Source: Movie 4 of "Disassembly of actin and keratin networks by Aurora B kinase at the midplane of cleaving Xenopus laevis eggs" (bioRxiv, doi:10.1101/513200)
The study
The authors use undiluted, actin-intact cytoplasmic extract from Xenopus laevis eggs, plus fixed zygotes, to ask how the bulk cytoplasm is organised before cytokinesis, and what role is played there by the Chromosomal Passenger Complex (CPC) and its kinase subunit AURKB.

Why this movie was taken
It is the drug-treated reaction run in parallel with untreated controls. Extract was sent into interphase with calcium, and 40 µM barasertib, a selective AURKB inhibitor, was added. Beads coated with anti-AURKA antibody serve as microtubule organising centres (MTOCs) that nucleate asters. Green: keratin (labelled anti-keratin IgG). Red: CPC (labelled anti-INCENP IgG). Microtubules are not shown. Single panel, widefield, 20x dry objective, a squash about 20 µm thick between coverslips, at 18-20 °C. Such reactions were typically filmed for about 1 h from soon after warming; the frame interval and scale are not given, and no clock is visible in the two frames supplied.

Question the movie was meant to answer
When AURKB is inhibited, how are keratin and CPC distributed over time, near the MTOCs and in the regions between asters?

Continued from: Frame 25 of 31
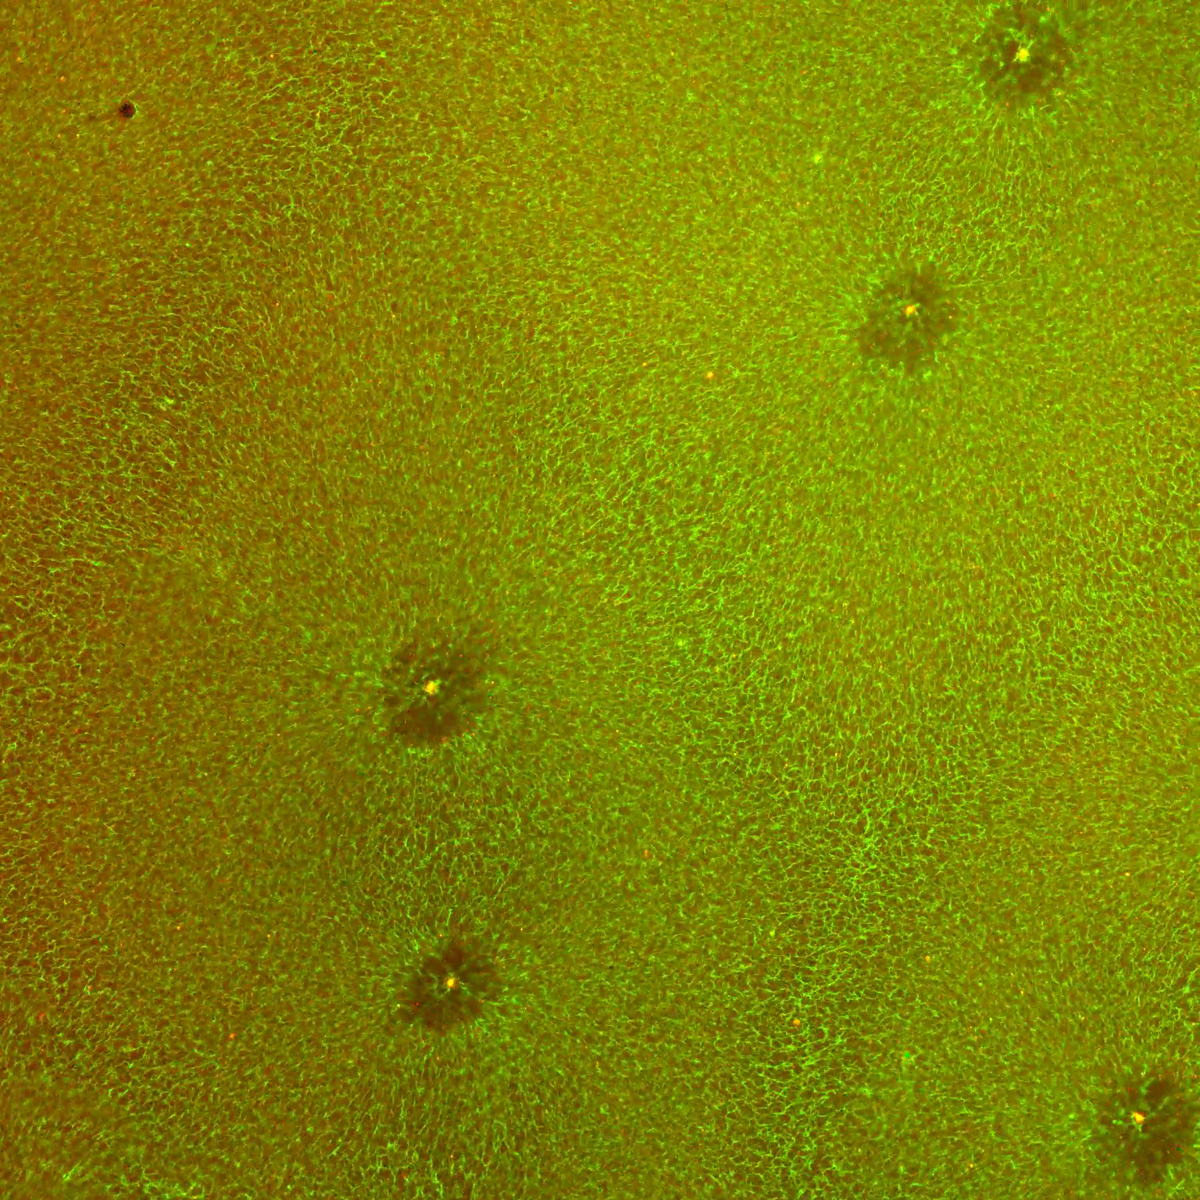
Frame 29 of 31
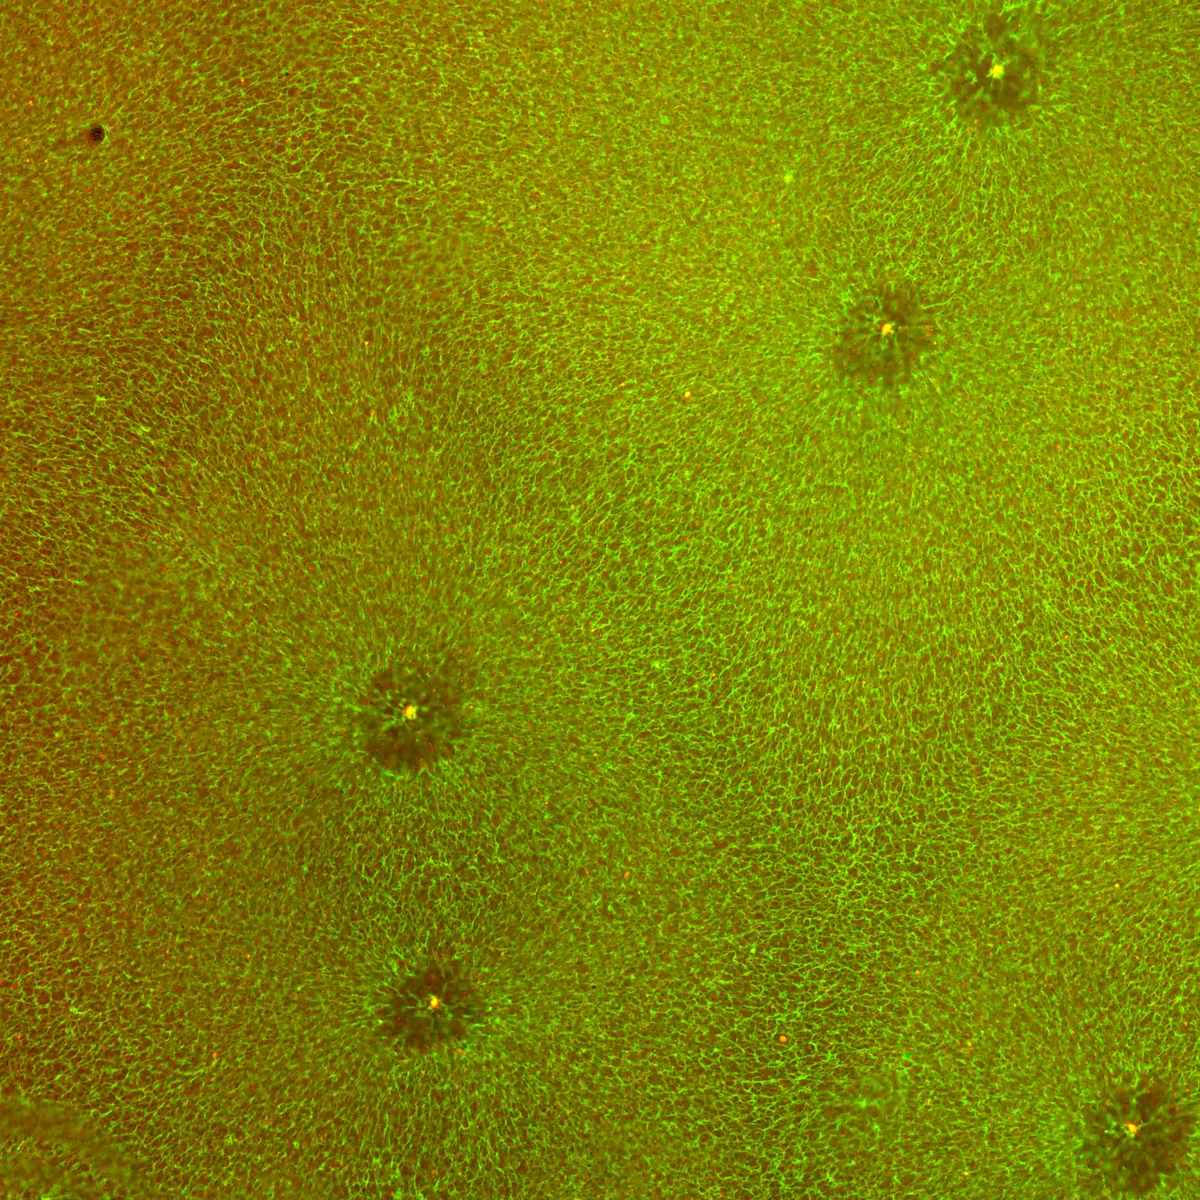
Keratin is spreading its mesh into cytoplasm that was only finely flecked, so the difference between inter-aster bands and their surroundings is disappearing. Linked threads now extend from the belt in the wide gap toward both facing asters and reach the clearing edges in places. The band beside the lower-right aster stands out less because its neighbours have caught up; smooth patches there may be out of focus rather than disassembled. Continued assembly and bundling probably drive this, rather than transport into one zone.

Threads in the belt still slant roughly along the line between the facing asters, whose distance has not changed, so microtubule guidance now seems at least as plausible as flow.

The asters keep their keratin-poor centres, but radial threads cross the rims and flecks show inside, suggesting that exclusion is incomplete. Apart from the bright points at the beads, CPC shows no enrichment at the asters and no boundary line, and keratin in the inter-aster zones stays intact, consistent with AURKB being needed for both boundary recruitment and keratin removal.

The left-hand pair closes by 1–2%, within the field's general compression; the upper pair holds its spacing, giving no sign of active separation.

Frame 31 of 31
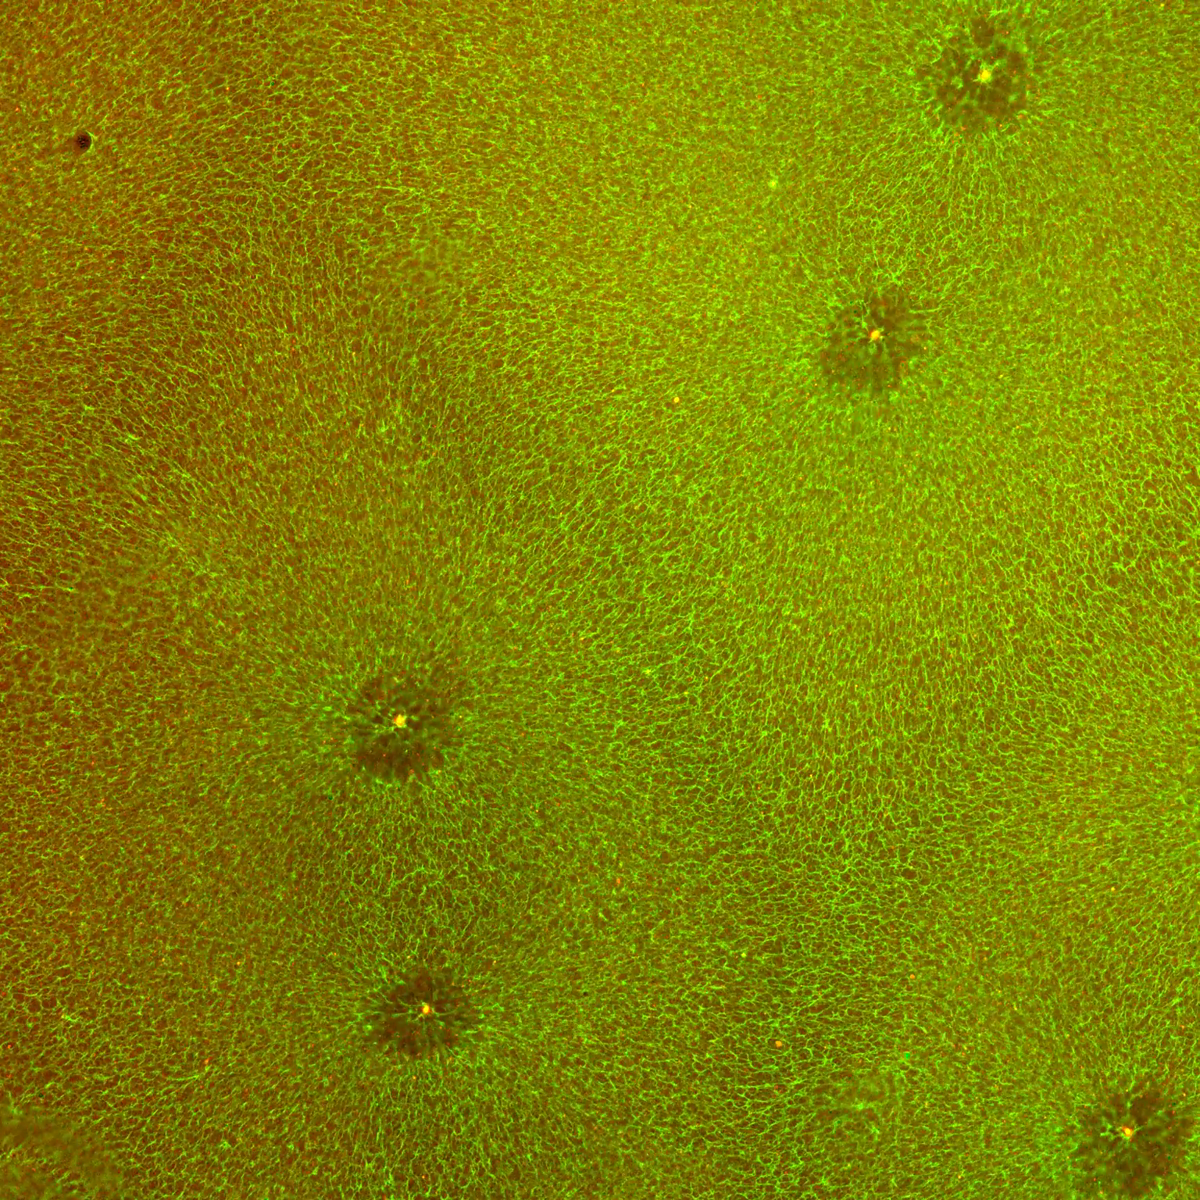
The keratin network is still maturing as the movie ends, as a continuous mesh that fills the cytoplasm between all the asters. Its threads become better linked in the wide gap between pairs and on the side away from the asters. Thread contrast still rises by about 3% per frame, so assembly and bundling have not clearly reached a plateau, although no new belt forms and no gap opens. Belt threads keep their slant although the facing asters hold their spacing, so stretching is not needed to maintain it. Microtubule guidance or keratin cross-linking could do so.

The asters keep keratin-poor centres, now much shallower than at their deepest and holding keratin clumps at the beads, with radial threads at the rims. They drift together with only about 1% change in spacing within either pair.

CPC ends as bright points at the beads, with no boundary line between any asters. With AURKB inhibited, this reaction therefore never formed a CPC boundary or cleared keratin between asters. In an untreated reaction (the paper's Movie 3A, a different experiment), CPC lines form at the boundaries and keratin is lost beside them, which supports AURKB being needed for both.

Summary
Times are frame numbers, since the movie gives no clock or interval. Interphase egg cytoplasm organises itself around bead MTOCs, whose microtubules were not imaged. In frames 1–2, CPC surrounded the MTOCs and spread along probable microtubule bundles, including streaks joining nearby MTOCs. By frame 3 it had left the aster centres, with diffuse clouds midway between paired MTOCs that faded by about frame 6. By frame 6, the asters had excluded keratin from star-shaped centres and narrow tracks along the pair axes. Growing microtubules, or organelles gathered among them, probably caused this.

Keratin then assembled into longer threads and refilled the tracks by about frame 10. From frame 14 it bundled most visibly along lines equidistant from neighbouring asters, forming a three-armed outline by frame 18. These bands joined by frame 25, and by frame 31 a still-maturing mesh filled the cytoplasm, with radial threads at the aster rims. The clearings were deepest around frames 8–10, then became shallower as keratin re-entered and clumped at the beads. Paired asters separated mainly before frame 14, then nearly held their spacing. Flow does not explain this: from frame 1 to 11 the left-hand pair separated by about 42% and the upper pair by 58%, while the cytoplasm around them stretched by about 2% and 12% along the same axes.

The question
With AURKB inhibited, keratin was depleted near MTOCs (strongly by frame 6) but filled the inter-aster zones, coarsening there from frame 14 and forming a continuous mesh by frames 25–31. CPC formed no line across any gap. After the early rays, streaks and midway clouds, it was diffuse, slightly reduced around the MTOCs, and bright only at the beads themselves.

The movie answers the descriptive question clearly. For the role of AURKB, comparison helps: in untreated extract (the paper's Movie 3A, a different experiment), CPC draws lines between asters at nearly twice the background and keratin is lost beside them, whereas here CPC is flat across the keratin bands. That supports AURKB being needed for both. It rests on one inhibitor, aster boundaries are inferred without a microtubule label, and bead-captured antibody could explain the MTOC points.

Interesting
1. Keratin clears from aster centres despite barasertib, then partly returns. Exclusion there may not need AURKB: CPC signal dips too, and in similar extract an organelle-rich zone around MTOCs excludes even 10 kDa dextran [PMC7759381], which favours crowding. The clearing is certain, its cause is not. Test by depolymerising microtubules, labelling organelles and inhibiting AURKA; also replace the beads with centrosomes.

2. CPC decorates fibres briefly, then lingers midway between paired asters. Early rays also appear and fade both in untreated extract (Movie 1A) and in another barasertib reaction (Movie 2A), so AURKB activity may matter less for this early binding than for building a lasting boundary. The midway clouds could be abortive recruitment, or the drug may act slowly. Confidence is moderate. Test by labelling microtubules, preincubating with barasertib for different times and using an independent CPC tag.

3. Pairs separate without CPC boundaries, then stop as keratin threads thicken. In similar extracts dynein and actomyosin drive separation, but an AURKB inhibitor was reported to block it completely (data not shown) [PMC7759381], so this early movement is unexpected. Early aster-based forces may not need boundaries, and a stiffening network may later resist them. I am fairly sure separation exceeds flow, but unsure that keratin stops it, since the timing is only correlated. Test with tracer beads, dynein or kinesin-5 inhibition, and blocked keratin assembly.

